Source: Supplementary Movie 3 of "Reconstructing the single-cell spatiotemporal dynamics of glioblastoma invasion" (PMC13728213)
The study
The authors grow patient-derived human glioblastoma cells in the brains of immunodeficient (nude) mice, cut live 300 µm brain slices, film them for days by confocal microscopy, and track the tumour cells and their surroundings by computer.

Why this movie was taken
It examines tumour cells alongside vessels and microglia/macrophages, mainly at the tumour border. Tumour cells express GFP (green). Red is tomato lectin-DyLight 594, which labels vessel endothelial cells and also microglia/macrophages. Frames are maximum projections from a 10X objective. The file opens with a title card over a whole slice, then shows labelled clips in turn: A, U3013MG (2.5 h per frame); B, U3028MG (0.95 h); C, U3220MG (1.03 h); D, U3054MG; E, U3180MG. The text also cites F (U3179MG) and G (tumour cells with microglia), but the last usable frame is from E, so it is unsure whether they appear. The clock is printed in hours and belongs to each clip. No drug treatment is mentioned for these clips.

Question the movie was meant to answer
How do tumour cells and the red-labelled vessels and cells near them behave over time, and does this differ between patient models?

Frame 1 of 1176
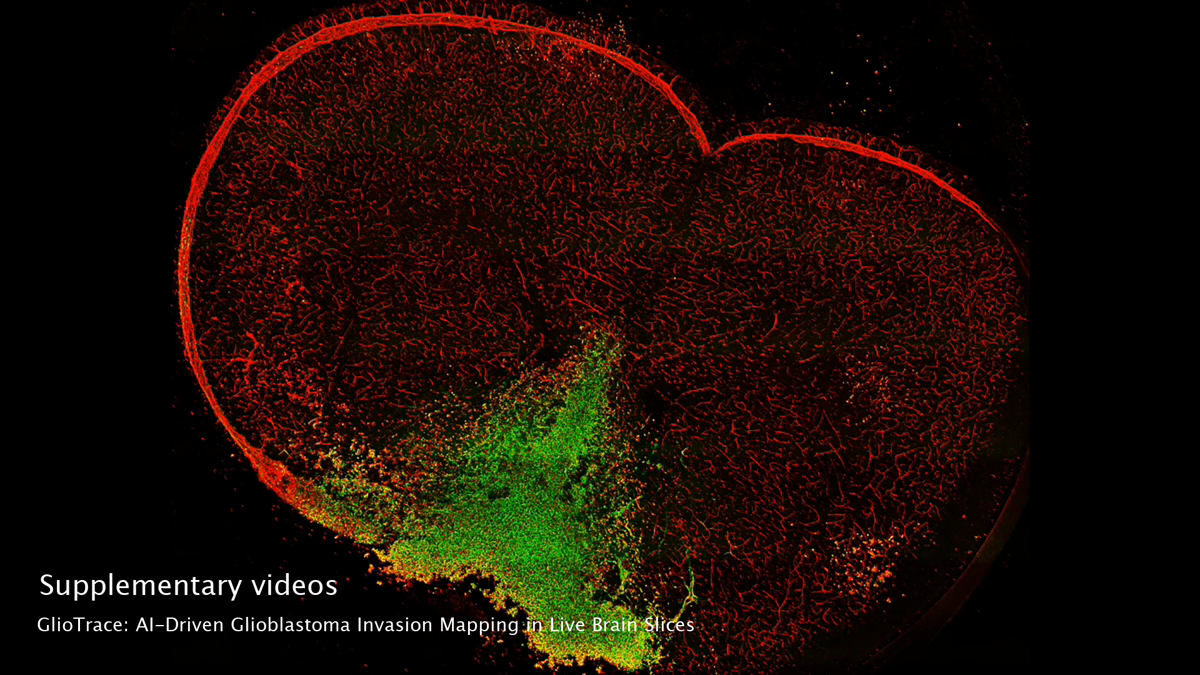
A human glioblastoma has established itself in a living slice of mouse brain, where it meets an intact host vascular bed and resident immune cells. Tumour cells report themselves by GFP, while tomato lectin binds glycans on endothelium and on microglia/macrophages, so shape must separate the two: branching tubes are vessels, compact or ramified bodies are probably myeloid cells. A cut slice has no blood flow, so vessels here serve as scaffold and signal source rather than as supply. In other work, glioblastoma cells invade along vessel walls, through parenchyma or along white matter, and recruit myeloid cells. The clips will test how these partners behave together, and whether that differs between patients.

In this title-card overview, the tumour forms a dense wedge reaching the slice edge, with a tapering tip and scattered cells at its flanks, which suggests infiltration. Capillaries pervade the uninvolved brain and lectin outlines its surface, probably the meninges. Within and beside the tumour this network gives way to punctate lectin signal, suggesting myeloid accumulation, vessel disruption or both. A few GFP-positive strands on one flank look vessel-like, hinting at perivascular spread. Overlap of the two labels at the margin could be close contact, engulfed tumour material, lectin binding to damaged cells or stacking in projection. A single still cannot show movement.

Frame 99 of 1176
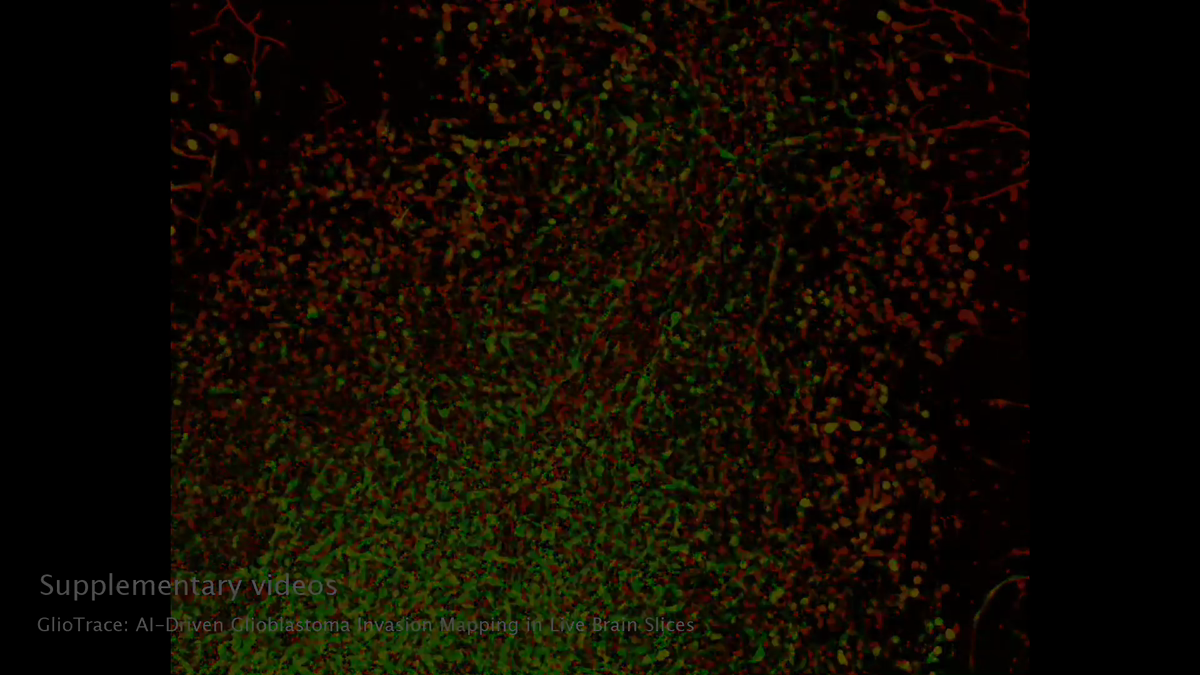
The glioblastoma border is layered, and host cells probably form part of it. The tumour interior is a dense mesh of short, elongated GFP-positive cells intermixed with lectin-positive bodies. Outward, GFP cells thin and compact, rounded lectin-positive cells dominate, then a vessel-poor strip separates parts of this rim from branching capillaries. That the punctate signal resolves into many discrete cell-sized bodies favours myeloid accumulation over vessel fragments alone, though rounded endothelial remnants remain possible. In other work, glioma cells attract microglia/macrophages with factors such as CSF2, although which factor dominates is disputed (PMC7403321).

Just outside the margin, a branching vessel and nearby round cells carry both signals, while long GFP-positive strands cross the tumour. These fit perivascular tumour cells and perhaps phagocytes holding GFP debris, but projection overlap could mimic either.

The view magnifies without a clock, so slight differences at the slice edge cannot establish invasion, and the final dimming is a title fade, not GFP loss.

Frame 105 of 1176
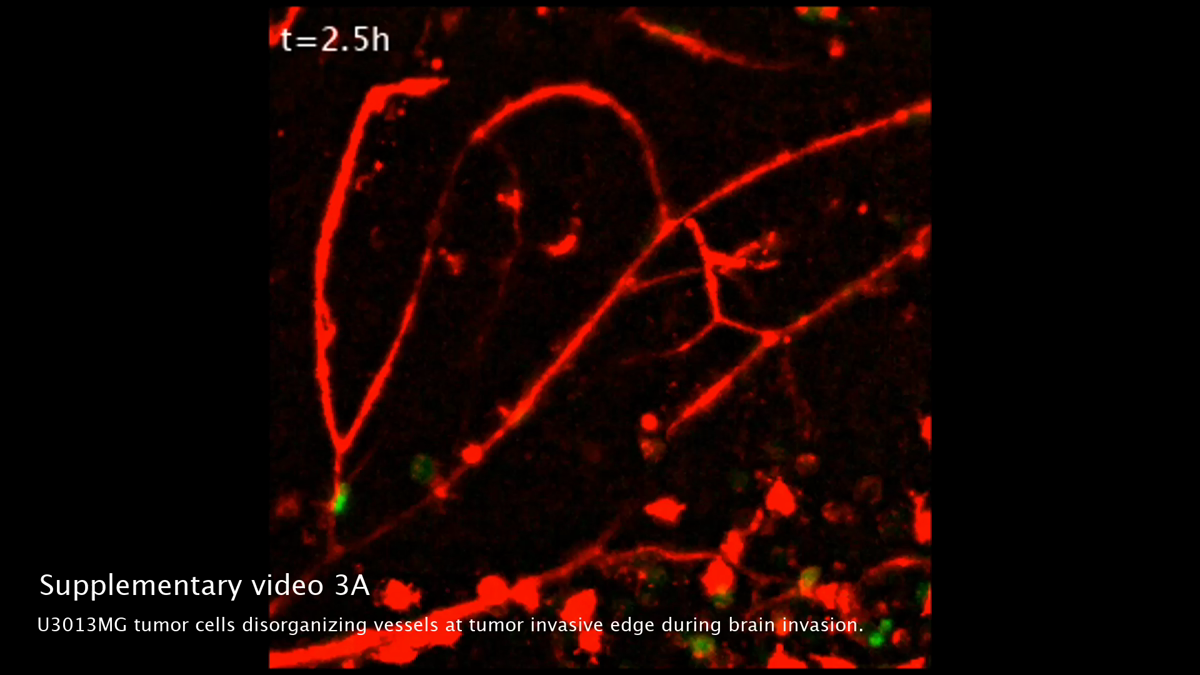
This is a new slice and a new starting point: at 2.5 h, the U3013MG invasive edge still has a largely continuous capillary bed, with only a few tumour cells entering it. Endothelium forms long, smooth tubes with clear branch points and one wide loop. Some tubes end abruptly, which could mean regression, but slicing or a vessel leaving the imaged depth would look the same.

One bright, elongated GFP-positive cell lies on a vessel just below a fork, consistent with perivascular contact, and a dimmer rounded one sits near another vessel. Large, compact lectin-positive cells crowd the thicker vessel on the more tumour-populated side, while small, irregular or branched ones lie between capillaries farther away. These are probably activated microglia/macrophages and more ramified microglia, respectively, so myeloid cells may reach or react at this edge ahead of most tumour cells.

The caption says tumour cells disorganize vessels, but one time point cannot show that; later loss, bending or displacement of these tubes would.

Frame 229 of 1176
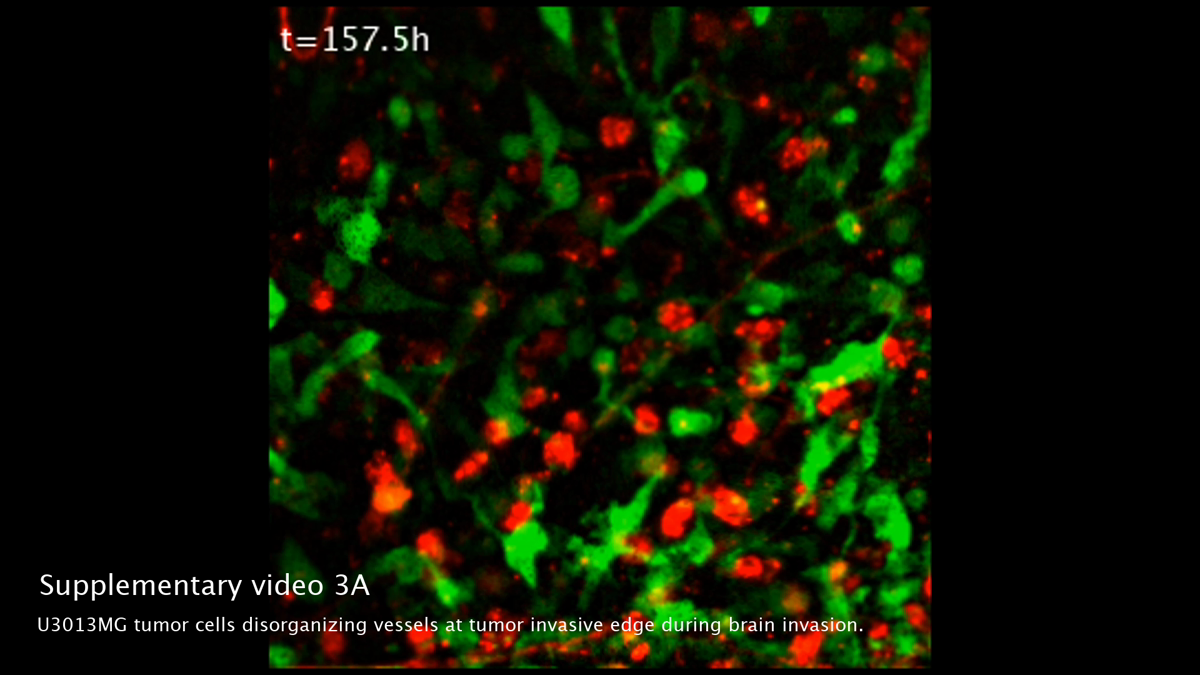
The glioblastoma takes over this border in sequence: myeloid-like cells first, tumour cells next, while the capillary bed is dismantled. By 27.5 h large lectin-positive cells have moved from the tumour side into the bed, supporting the earlier idea that they precede most tumour cells. The thick vessel there is no longer traceable and nearby capillaries have thinned. GFP-positive cells become common from about 40 h and keep increasing to form a dense population of spindle-shaped and branched cells, probably through both invasion and division.

The vessels nearest the tumour are lost first, mostly fading and breaking in place. The long outer vessel fails differently. It stays long until about 97 h, when a tumour cell lies at its bent free end; that end then withdraws along the vessel's own line, and the tube shortens into one lectin-positive lump that also carries GFP by 130 h. This fits retraction of a vessel that has lost an anchor, perhaps with a tumour cell or phagocyte attached. A faint diagonal remnant persists elsewhere. Tumour- or myeloid-driven regression could explain the order, but absent flow, lectin loss or bleaching may contribute to the fading. The lectin-positive cells later become smaller and granular, probably holding internalized lectin or vessel debris; some also carry GFP, suggesting uptake or overlap in projection.

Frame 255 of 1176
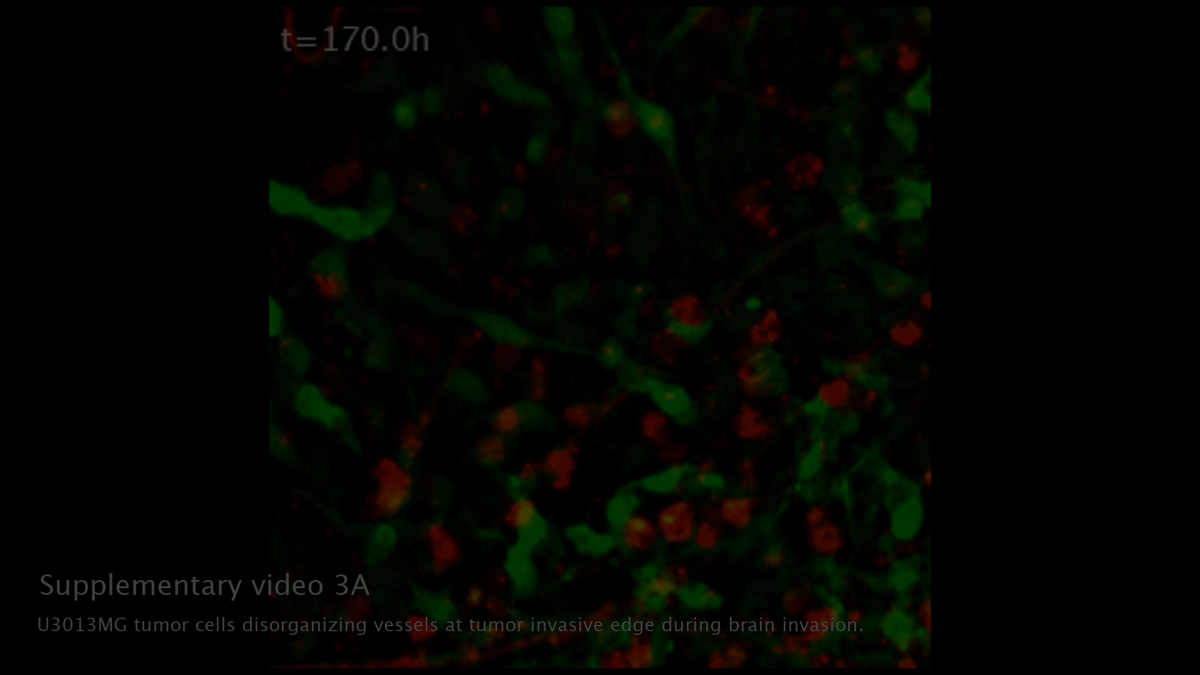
With the capillary bed largely gone, the U3013MG tumour cells keep moving and reshaping, while most lectin-positive cells hold their ground. Between 157.5 and 170 h, GFP-positive cells change from one time point to the next: a long spindle cell extends inward near one side at 162.5 h and is replaced by shorter, curved forms, though 2.5 h sampling leaves its identity uncertain. Some elongated cells cross the faint diagonal vessel remnant, while at 165 to 167.5 h another lies stretched along it. Even a faded vessel may therefore still guide some cells, probably through leftover basement membrane, but guidance is not obligatory; the crossing cells probably pull on matrix or on neighbouring cells.

Several granular myeloid-like cells stay near their earlier positions. Near the dense tumour side, a few gather beneath an arched tumour cell, and some show GFP overlap within their outlines. This fits uptake of tumour debris by phagocytes, but stacking in projection remains possible. The vessel remnant persists without visible regrowth. The clip ends at 170 h, and the final dimming is a fade.

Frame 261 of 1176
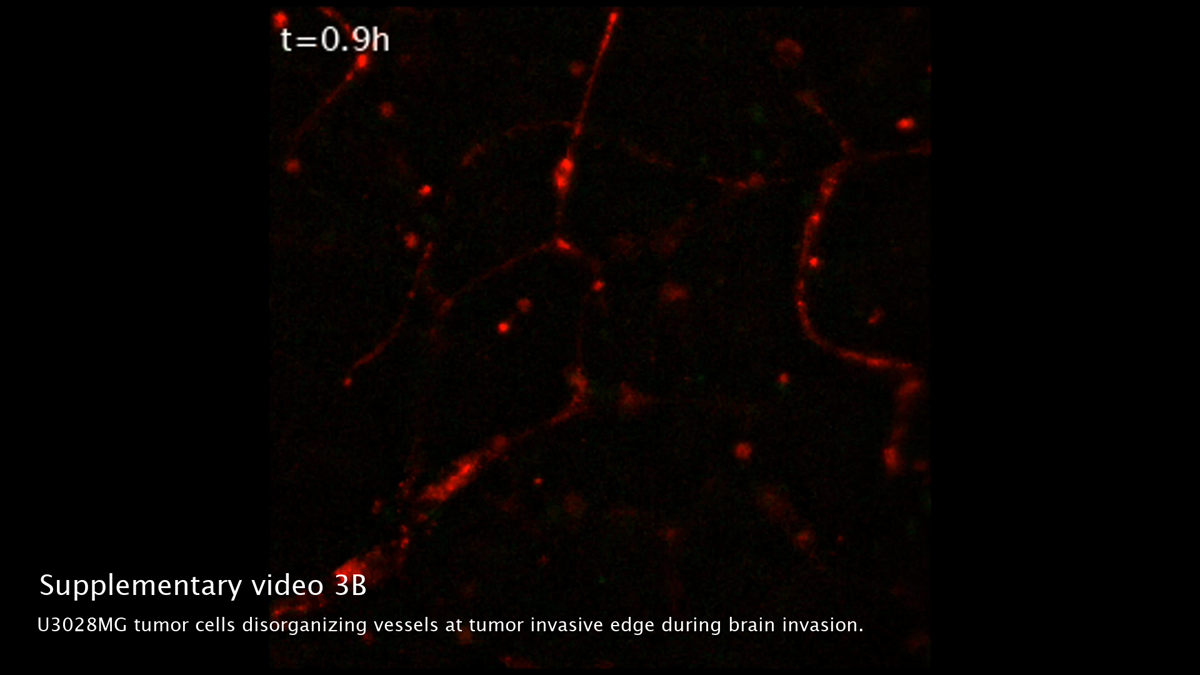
A second patient model, U3028MG, starts in brain tissue the tumour has barely reached: at 0.9 h a sparse host capillary network is present, but no clear GFP-positive cell body. Only faint specks and a very thin GFP trace beside the thickest vessel rise near background, so a fine tumour process there is possible but unproven.

The endothelium already looks uneven. Some capillaries are thin and beaded, with bright swellings along them or at forks, and the thickest vessel is granular and patchy. The swellings could be endothelial cell bodies, attached perivascular macrophages or early constriction. Because this precedes visible tumour contact, slicing injury, lost flow or patchy lectin binding could explain it, so beading alone cannot be blamed on tumour cells here.

Small, round lectin-positive bodies, probably microglia/macrophages or endothelial fragments, lie scattered between vessels, without the large, crowded cells seen at the U3013MG start. Later frames must show whether vessel loss follows tumour arrival.

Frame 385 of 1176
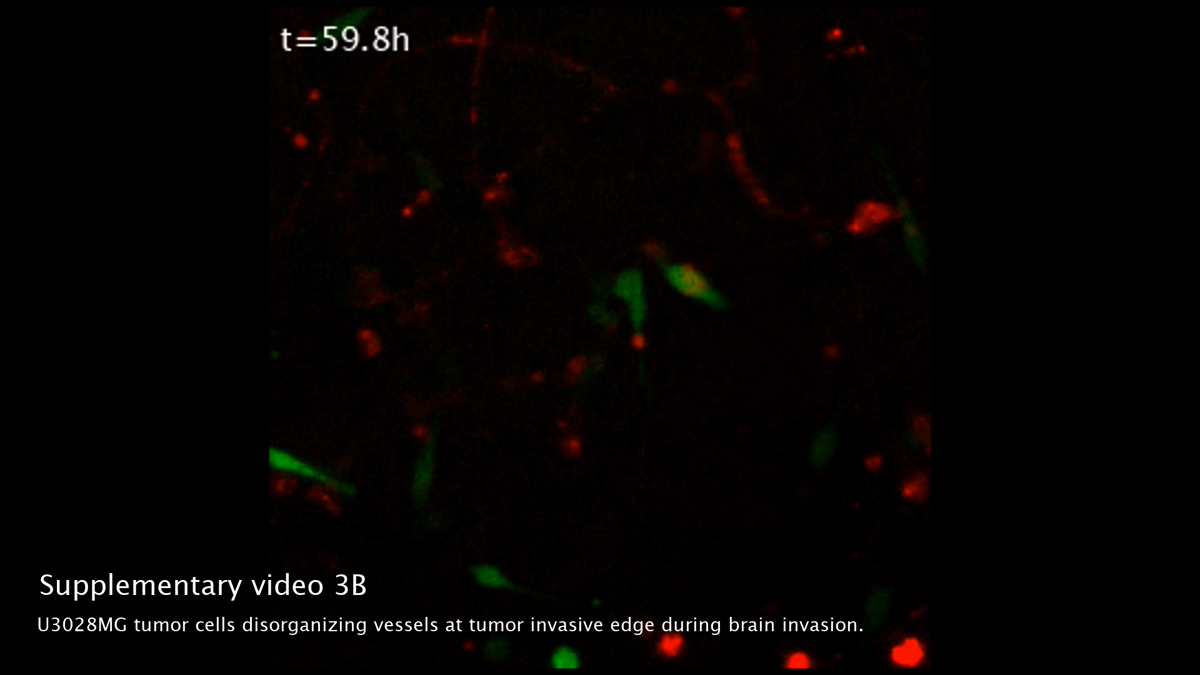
Sparse, motile U3028MG cells enter this capillary bed within hours, and the bed breaks down around them without the dense takeover seen in U3013MG. GFP-positive cells appear by 8.5 h, reach one end of the granular thick vessel by about 16 h, and several line up along its remnant at 30.4 h, consistent with perivascular migration. Others are spindle-shaped between vessels, so the route is mixed. Some proliferation and perhaps death accompany the movement: beside the thick vessel a tumour cell rounds up and is two touching cells at 21.8 h, which fits division, while another condenses and shows small globules at 19.0 h, which fits blebbing or death. Without a dense build-up, migration still explains most of the change.

The thick vessel is already splitting into beads at 10.4 h, with little GFP beside it, so injury or lost flow may have started what tumour contact then worsened. The central loop thins and fragments by 41 h and is reduced to faint pieces by 59.8 h; upper and outer vessels persist, dimmer. Their joint shift late on is drift, not tumour pulling.

Irregular lectin-positive clumps remain, probably endothelial debris or phagocytes. One tumour cell overlaps lectin signal, which could be uptake, contact or projection. No clear myeloid front precedes invasion here.

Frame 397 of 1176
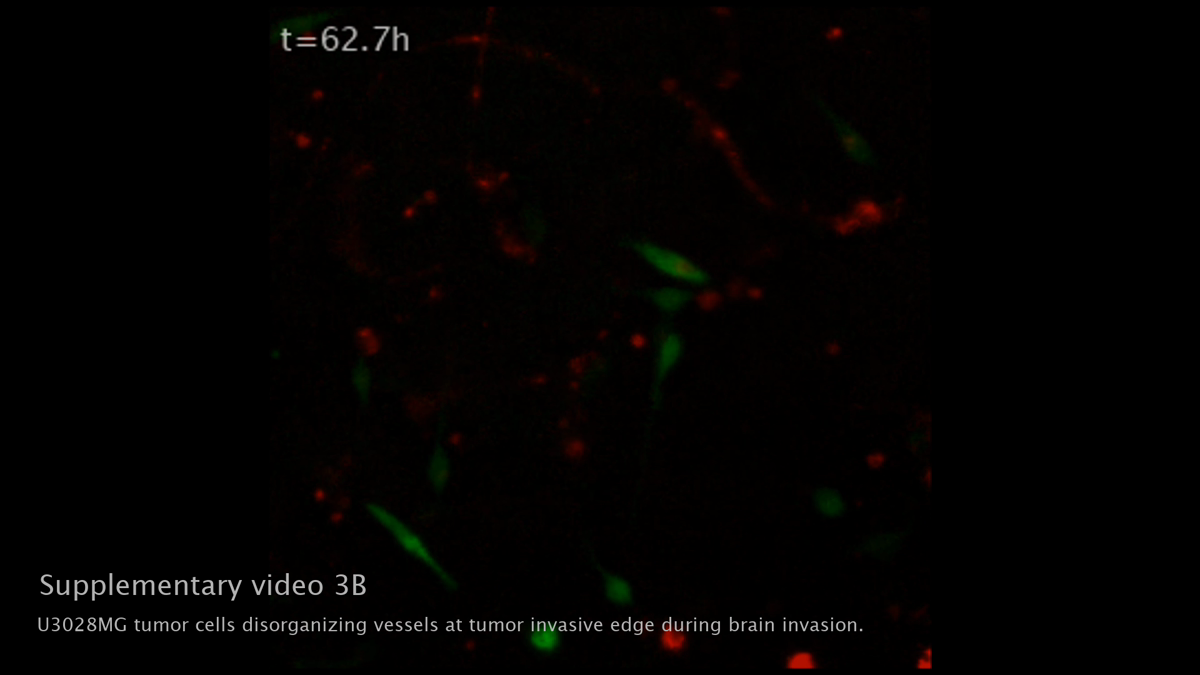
U3028MG cells keep migrating through tissue whose vessels have largely broken down, while most lectin-positive bodies barely move. Over about 3 h, a long spindle cell enters from one side and advances roughly its own length past small lectin-positive bodies, and another tumour cell leaves the large clump at the end of the surviving vessel. Neither needs an intact vessel to follow; they probably grip matrix, neural processes or vessel remnants too faint to see.

The cell that overlapped lectin signal changes shape, and most of that signal then lies beside it, leaving only a faint speck. This favours contact or projection over stable uptake. Beneath it, a branched GFP-positive shape resolves into two bodies, probably overlapping cells separating, though a division cannot be excluded at this sampling.

The vessel segments show no regrowth, and faint curved lectin traces of the former loop persist near detection. The final dimming is a fade at 62.7 h.

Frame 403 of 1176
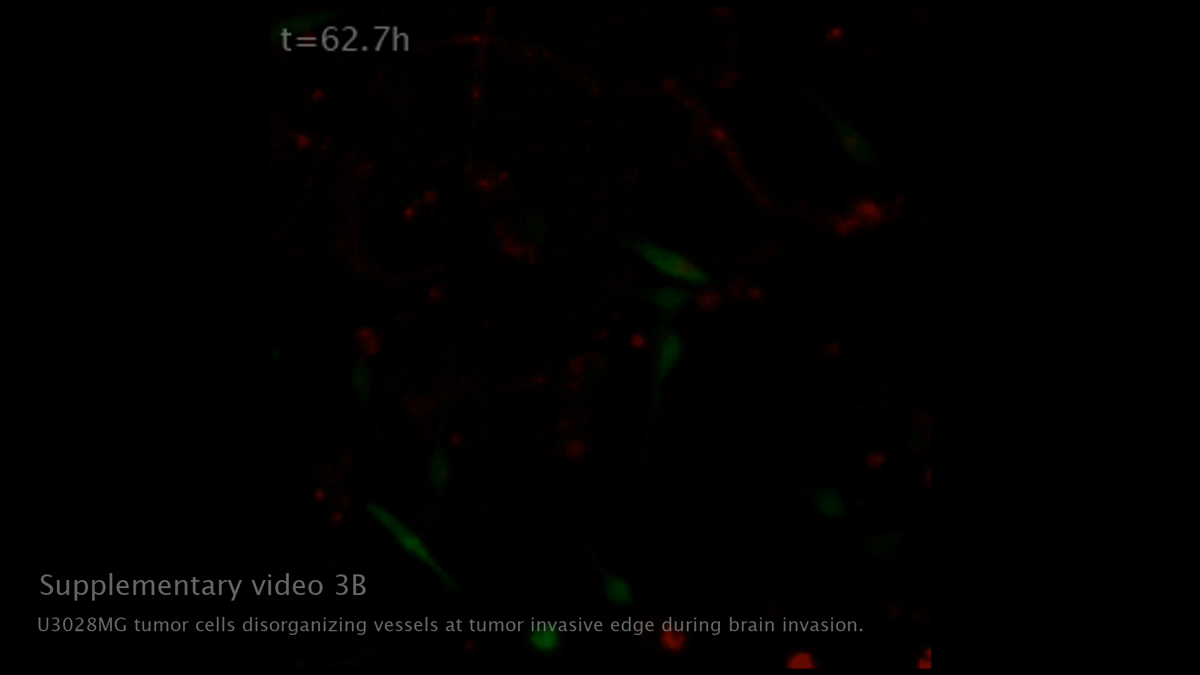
The slice does not change over this interval: the clock stays at 62.7 h, every tumour cell and lectin-positive body keeps its place and shape, and both labels dim together with the caption, so this is the clip fading out rather than cell death or loss of GFP or lectin.

The held time point does show how U3028MG ends. Separate spindle-shaped tumour cells, one with a long thin process, lie among vessel fragments, and a faint lectin-positive arc still runs toward the surviving outer segment, which supports partial breakdown rather than complete removal of the bed. Small lectin specks overlap the central spindle cell and another tumour cell near the outer vessel. These could be captured debris or lectin-positive material above or below the cell, and a still projection cannot separate the two. Compared with the dense U3013MG endpoint, tumour cells here remain sparse, although this clip is much shorter.

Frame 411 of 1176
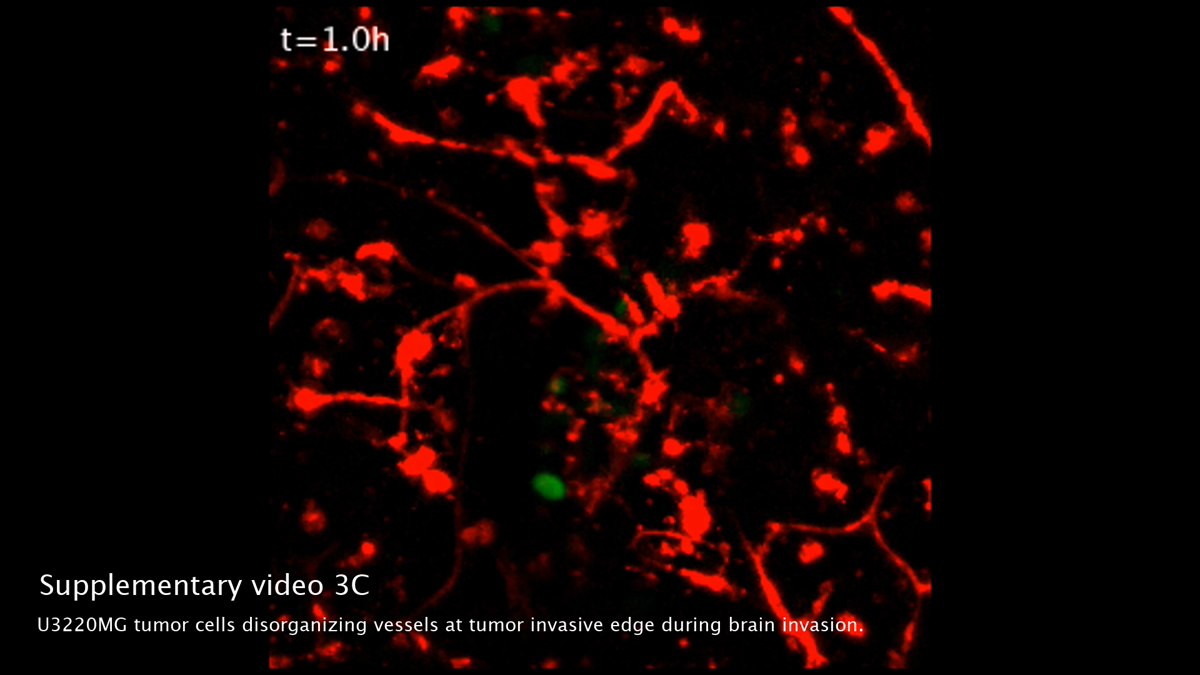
A third patient model, U3220MG, starts in tissue where host vessels and probable myeloid cells far outnumber tumour cells: at 1.0 h one bright GFP-positive cell lies near the central vessel, with a few dimmer ones around that vessel's fork. The bright cell is a smooth oval without visible processes, so it may be resting between migratory steps, rounding for division or stressed. The dim cells probably lie deeper or express less GFP.

The endothelium still forms branching tubes, but some are hair-thin and others end bluntly or break into beads, including where no tumour cell is visible. As in U3028MG, some damage therefore precedes visible contact, and slicing or lost flow could explain it.

Large lectin-positive bodies sit on vessels and at forks, probably perivascular macrophages or activated microglia, though swollen endothelium is possible. A granular lectin cluster beside the central vessel overlaps faint GFP, which could be phagocytosed tumour material or projection overlap.

